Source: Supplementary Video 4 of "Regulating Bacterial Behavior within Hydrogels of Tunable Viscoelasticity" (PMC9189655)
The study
The authors embed Escherichia coli at low density in Pluronic F127 hydrogels (30% w/v) containing different proportions of a diacrylated Pluronic, which adds permanent covalent crosslinks after UV exposure. They test whether the mechanical properties of the gel affect the bacteria inside it.

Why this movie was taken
It is one of five movies, one per gel composition (DA 0, 25, 50, 75, 100; the number is the percentage of diacrylated Pluronic). This one is listed as DA 75; the frames carry no gel label. The bacteria are an endotoxin-free strain (ClearColi BL21(DE3)), probably carrying the plasmid pUC19, in gel made with LB medium inside a microchannel, kept at 37 °C without medium exchange. Single-panel bright-field time lapse, no fluorescent marker, one focal plane near mid-height of the channel. Frames are 15 min apart; the printed clock runs from 00:30 to 08:45 h. Scale bar 10 µm.

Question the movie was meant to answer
What do bacteria enclosed in this gel do over several hours, and do their size, shape and arrangement change?

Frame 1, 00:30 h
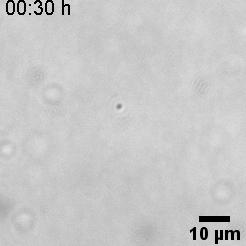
The system is a single E. coli, or a few scattered ones, walled in by a synthetic gel. At 30% and 37 °C, Pluronic F127 chains pack into nanometre-scale micelles, far too small and crowded for a bacterium to pass between, while the sugars, peptides and oxygen of LB can diffuse through. In the DA 75 gel, most chains carry acrylates, so UV-formed covalent bonds tie micelles together and limit how far the gel can flow and rearrange. A growing rod normally uses turgor to stretch its peptidoglycan wall as new material is inserted, elongates and splits at mid-cell, and in liquid the daughters drift apart. Here each increase in volume must displace gel, and daughters should stay where they are born. The movie asks whether that resistance alters growth, shape and packing.

At 00:30 h the bacteria are dispersed, with no colony visible. One compact body lies in focus near the centre, about 2 µm across, consistent with a single cell; its nearly round outline may be a short rod seen partly end-on. The faint rings and smudges around it are probably other cells above or below the focal plane. One frame cannot show whether any of them is growing, or even alive.

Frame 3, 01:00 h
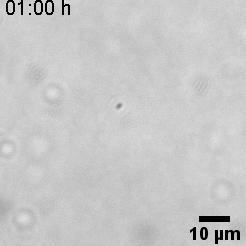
The central bacterium has probably begun to grow, lengthening along one axis while staying where it was embedded. Its outline goes from nearly round to a short oval over the half hour, stepwise through 00:45, reaching roughly 2.5 µm with little change in width. That pattern fits rod-type growth, in which MreB-guided enzymes insert new peptidoglycan along the side wall while turgor stretches it, so the gel is evidently yielding at least slightly at the cell's ends. A rod tilting into the focal plane, or a small focus drift, could give a similar change, so growth is likely but not proven.

No constriction or separate daughters can be resolved. E. coli in rich LB at 37 °C can double in 20–30 min, so a cell this slow may still be recovering from embedding and UV exposure; ClearColi's altered outer membrane might also slow it. The out-of-focus bodies hold their positions too, as expected if the gel prevents swimming and drift.

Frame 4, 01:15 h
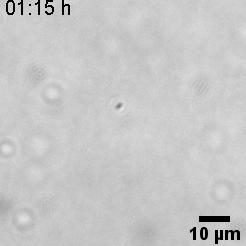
The central bacterium is most likely still elongating, and the gel is still giving way at its poles. The cell now measures about 2.8 µm against roughly 2.5 µm at 01:00 h, along the same diagonal axis, with little change in width and no shift of position. The gain is near the resolution limit, but it continues the earlier trend. The out-of-focus bodies keep nearly the same ring sizes, which makes focus drift a weaker explanation, although a slow tilt of the rod remains possible.

If the lengthening is real, turgor is still driving wall extension against the gel's resistance, and nutrients are reaching the cell. The rod is probably replicating and segregating its chromosomes before FtsZ-directed septation, but this image cannot show that. Its outline is slightly uneven, with one end darker, yet no clear mid-cell constriction separates two daughters. A few of the other bodies, most clearly some of the bright ones, have been gaining contrast since 00:30 h, a first hint that they too are adding mass; for most of the rest the change is still within the noise.

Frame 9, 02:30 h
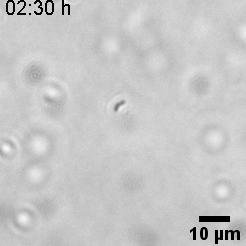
The central bacterium is growing steadily, and its lineage has probably reached its first division with the gel holding the products together. Its visible outline lengthens at every step, from about 2.8 to just over 5 µm in 75 min at nearly constant width until the bend, which makes simple tilting much less likely. Allowing for blur at the ends, the body goes from roughly 2 to 4.4 µm, a length doubling time close to 1 h. That is well short of E. coli's best rate in LB but shows that the crosslinked gel has not stopped vigorous growth.

The rod stays straight until about 02:00 h, curves slightly at 02:15 h and has a distinct bend near its middle at 02:30 h. A faint paler band near mid-length at 02:00–02:15 h hints at a septum, though it is close to the noise. Most likely a septum has formed there and the two halves, pushing end to end against resisting gel, have begun to buckle at this weak joint. A single bent, undivided cell remains possible, since no gap is resolved.

Bodies on both sides of focus gain contrast together, many of them about doubling it over the interval, which focus drift alone would not readily cause, so other embedded cells are probably adding mass too. None visibly migrates.

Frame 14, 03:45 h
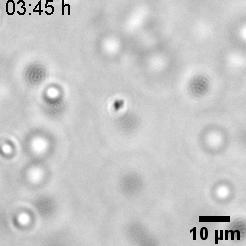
The central lineage has stopped extending as a line and is folding into a compact microcolony. The bend at 02:30 h sharpens by 02:45 h into a kink too abrupt for one stiff-walled rod, strengthening the case that division had already occurred there. From 02:45 to 03:00 h the cluster shortens end to end while its area keeps rising, which is what folding during growth should do. It thickens and shows several lobes, and by 03:45 h it is a dark, irregular clump a little over 4 µm across, shorter than the rod of just over 5 µm but much broader. Individual cells cannot be counted.

Probably, daughters elongating against the gel at both ends are pushed sideways at their flexible junction, then grow alongside one another. Crosslinked gel resists a long cavity being driven open at its tips, so a rounder cluster likely costs less deformation. The darkening suggests that cells also overlap in depth.

The out-of-focus bodies roughly double their contrast without moving, consistent with neighbouring lineages growing in place. Most look round, though blur hides their true shapes; one near the edge of the field is clearly elongated, about 8 µm long.

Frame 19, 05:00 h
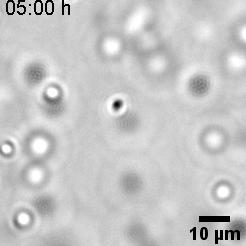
The central lineage is consolidating into a smoother, denser microcolony, and its growth is slowing but has not stopped. Its lobes merge between 03:45 and about 04:30 h into a dark oval a little over 4 µm long. The oval gains width more than length, so its projected area rises by about a quarter over the interval. Most likely the daughters are still adding wall and cytoplasm, filling the notches between them and stacking in depth, so more refractive material lies along the light path. The elastic, crosslinked gel would favour this by pressing inward on any protruding cell.

At the earlier doubling time of about 1 h, volume would more than double in 75 min and a rounded colony would be about 30% wider. If depth has grown in proportion to width, the observed volume gain is nearer 40%, a doubling time of some 2–3 h. The slowdown could come from gel pressure or from falling oxygen or nutrients, and unseen extension along the viewing axis would make it smaller. A slight shift of the clump out of focus could also smooth its outline.

The neighbouring bodies stay put and typically gain about 45% in contrast, after doubling it in the preceding 75 min, so they too are probably still growing but more slowly.

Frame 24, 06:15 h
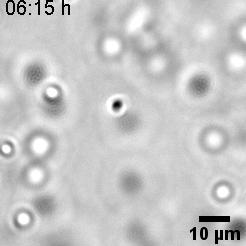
The central microcolony is close to a size plateau, so its net growth has slowed sharply. It stays a compact oval with a dark outline of about 3.9 by 3 µm, marginally rounder, with only about 6% more projected area than at 05:00 h. Had the early doubling time of about 1 h continued, its volume would have more than doubled over these 75 min and a rounded colony would be about 30% wider. My earlier caution that growth might be hidden by geometry is therefore weaker, though some expansion along the viewing axis could still escape notice.

The neighbouring colonies keep their positions and are still adding contrast, typically 10–20% over the interval, so they have slowed rather than stopped. The brightest ones look constant only because they have reached the display ceiling. A slowdown shared across depths suggests a shared limit. Two are plausible: covalently crosslinked gel cannot relax fully, so stress on each colony persists as its cavity widens; and without medium exchange, oxygen and nutrients may run low, pushing cells toward stationary phase. This movie cannot separate them. Nothing indicates lysis or escape.

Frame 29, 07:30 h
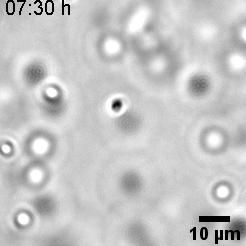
The microcolonies are still growing, but slowly: none moves, breaks up or escapes over these 75 min, and small gains continue in most of them. The central one gains about 11% in projected area, almost all of it in width (about 3.0 to 3.2 µm, against a nearly constant length of about 4 µm), so it is also becoming rounder. Most neighbours with contrast still below the display ceiling gain roughly another 10–20%.

This is far below the early rate, at which the central colony's volume would have more than doubled; if depth follows width, the gain is about 15–20%, a doubling time of several hours. From about 06:45 to 07:00 h a paler wedge opens on one side of its dark interior, giving it an arched look by 07:30 h. Probably the cells inside are no longer evenly stacked, or the thickening colony is bending light differently; a slight focus drift could contribute, so loss of material cannot be inferred.

The continued gain suggests that at least some cells remain intact and metabolically active, and that turgor still just exceeds the gel's resistance. Mechanical stress and dwindling oxygen or nutrients both remain possible brakes. Bright-field cannot separate these or show viability.

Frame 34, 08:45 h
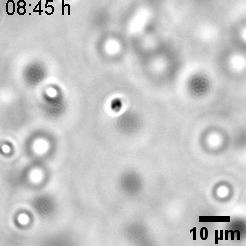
The microcolonies are near a standstill, with only slow residual growth and no movement, break-up or escape up to 08:45 h. The central one gains about another 10% in projected area and rounds further, to about 4.1 by 3.5 µm, while the paler wedge in its interior becomes more distinct. Its neighbours typically change by only 4–10%, and several are flat. A slight focus drift may exaggerate the central colony's last gain, since some neighbours look marginally smaller.

Over the whole movie, one founder elongates, probably divides, buckles, folds into a rounded cluster and then slows to a small fraction of its early rate. The covalently crosslinked gel probably favours rounding by keeping daughters together and pushing back elastically.

The cause of the slowdown remains open. Even small colonies could together matter: if each holds 10–20 cells and about 20 lie within a visible depth of some 60 µm, density approaches 10⁹ cells per ml, where oxygen and nutrients in unreplenished LB typically become limiting. That depth and cell count are guesses, so depletion and mechanical braking both remain plausible. Comparison with softer gels, or medium exchange, would help separate them; slow expansion alone does not show how many cells are viable.

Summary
A bacterium in this gel can enlarge only by displacing a crosslinked micelle network too fine to swim through, while nutrients and oxygen diffuse in from the LB held in the gel. One E. coli in focus, about 2 µm across at 00:30 h, lengthens to 2.8 µm by 01:15 h and just over 5 µm by 02:30 h, doubling its length in about 1 h over that stretch. It curves slightly at 02:15 h, bends near its middle at 02:30 h, kinks by 02:45 h, and becomes a lobed clump by 03:45 h. The likely reading is division followed by buckling of daughters growing end to end. The lobes merge into a dark, compact body by about 04:30 h.

Expansion then slows sharply without stopping. The colony's projected area rises about 25% from 03:45 to 05:00 h, 6% in the next 75 min and about 10% in each of the last two intervals, mostly in width, so it also becomes rounder. Neighbours, which roughly double their contrast per 75 min up to 03:45 h, gain about 45%, then 10–20% twice, and finally 4–10%. They stay in place throughout.

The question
Enclosed bacteria grow, stay where they were embedded and form compact microcolonies. Size and shape clearly change: a short rod (00:30 and 01:15 h), a longer, bent rod (02:30 h), an irregular clump (03:45 h) and a rounded colony (06:15 and 08:45 h). Arrangement appears to shift from a line to a cluster, but division is inferred and cells cannot be counted. Only one lineage is in focus, although contrast gains in its neighbours suggest that growth is general.

The companion movies help with the role of crosslinking, with one central lineage each. In DA 0 the lineage extends as a nearly straight file to almost 13 µm by 03:30 h, zigzags only later and ends about 20 µm long; in DA 25 it is a curved file of about 14 µm. In DA 50 it folds from about 7 µm at 02:30 h, and in DA 75 and DA 100 at only 4–5 µm. Early lengthening is similar in DA 0 (doubling in about 55 min) and here, so crosslinking seems to change where growth goes more than how fast it starts. Related work on E. coli Nissle in less concentrated gels of this type likewise found elongated colonies without covalent crosslinks and near-spherical ones with them [PMC12152833]. Viability, three-dimensional shape and the cause of slowing remain unresolved.

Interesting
1. The central lineage buckles before it rounds. Compression by the gel could fold a chain at its newest division site, and folding at shorter lengths in more crosslinked gels supports this. Adhesion between daughters or bending of one cell could look similar. I am fairly confident of the folding and moderately so of its cause. Membrane and septum labels, with beads tracking gel strain, would test it.

2. Colonies at different depths slow over the same period, and so do those in the other gels: even the uncrosslinked DA 0 file, which doubles hourly until 03:30 h, lengthens only from 15.6 to 17.2 µm between 04:00 and 05:00 h. A slowdown shared by soft and stiff gels points toward depletion of oxygen or nutrients more than toward covalent gel stress, though every gel confines its cells to some degree. Medium exchange, an oxygen sensor and different seeding densities would separate these, as would releasing cells from the gel.

3. One out-of-focus body near the edge of the field is already elongated by 02:30 h (about 8 µm) and stays so to 08:45 h (nearly 10 µm) while thickening. It could be a chain resisting buckling, a filamentous cell or two overlapping colonies. I have low confidence in any of these. Confocal stacks of fluorescent cells, and colony aspect ratios across the gels, would decide.

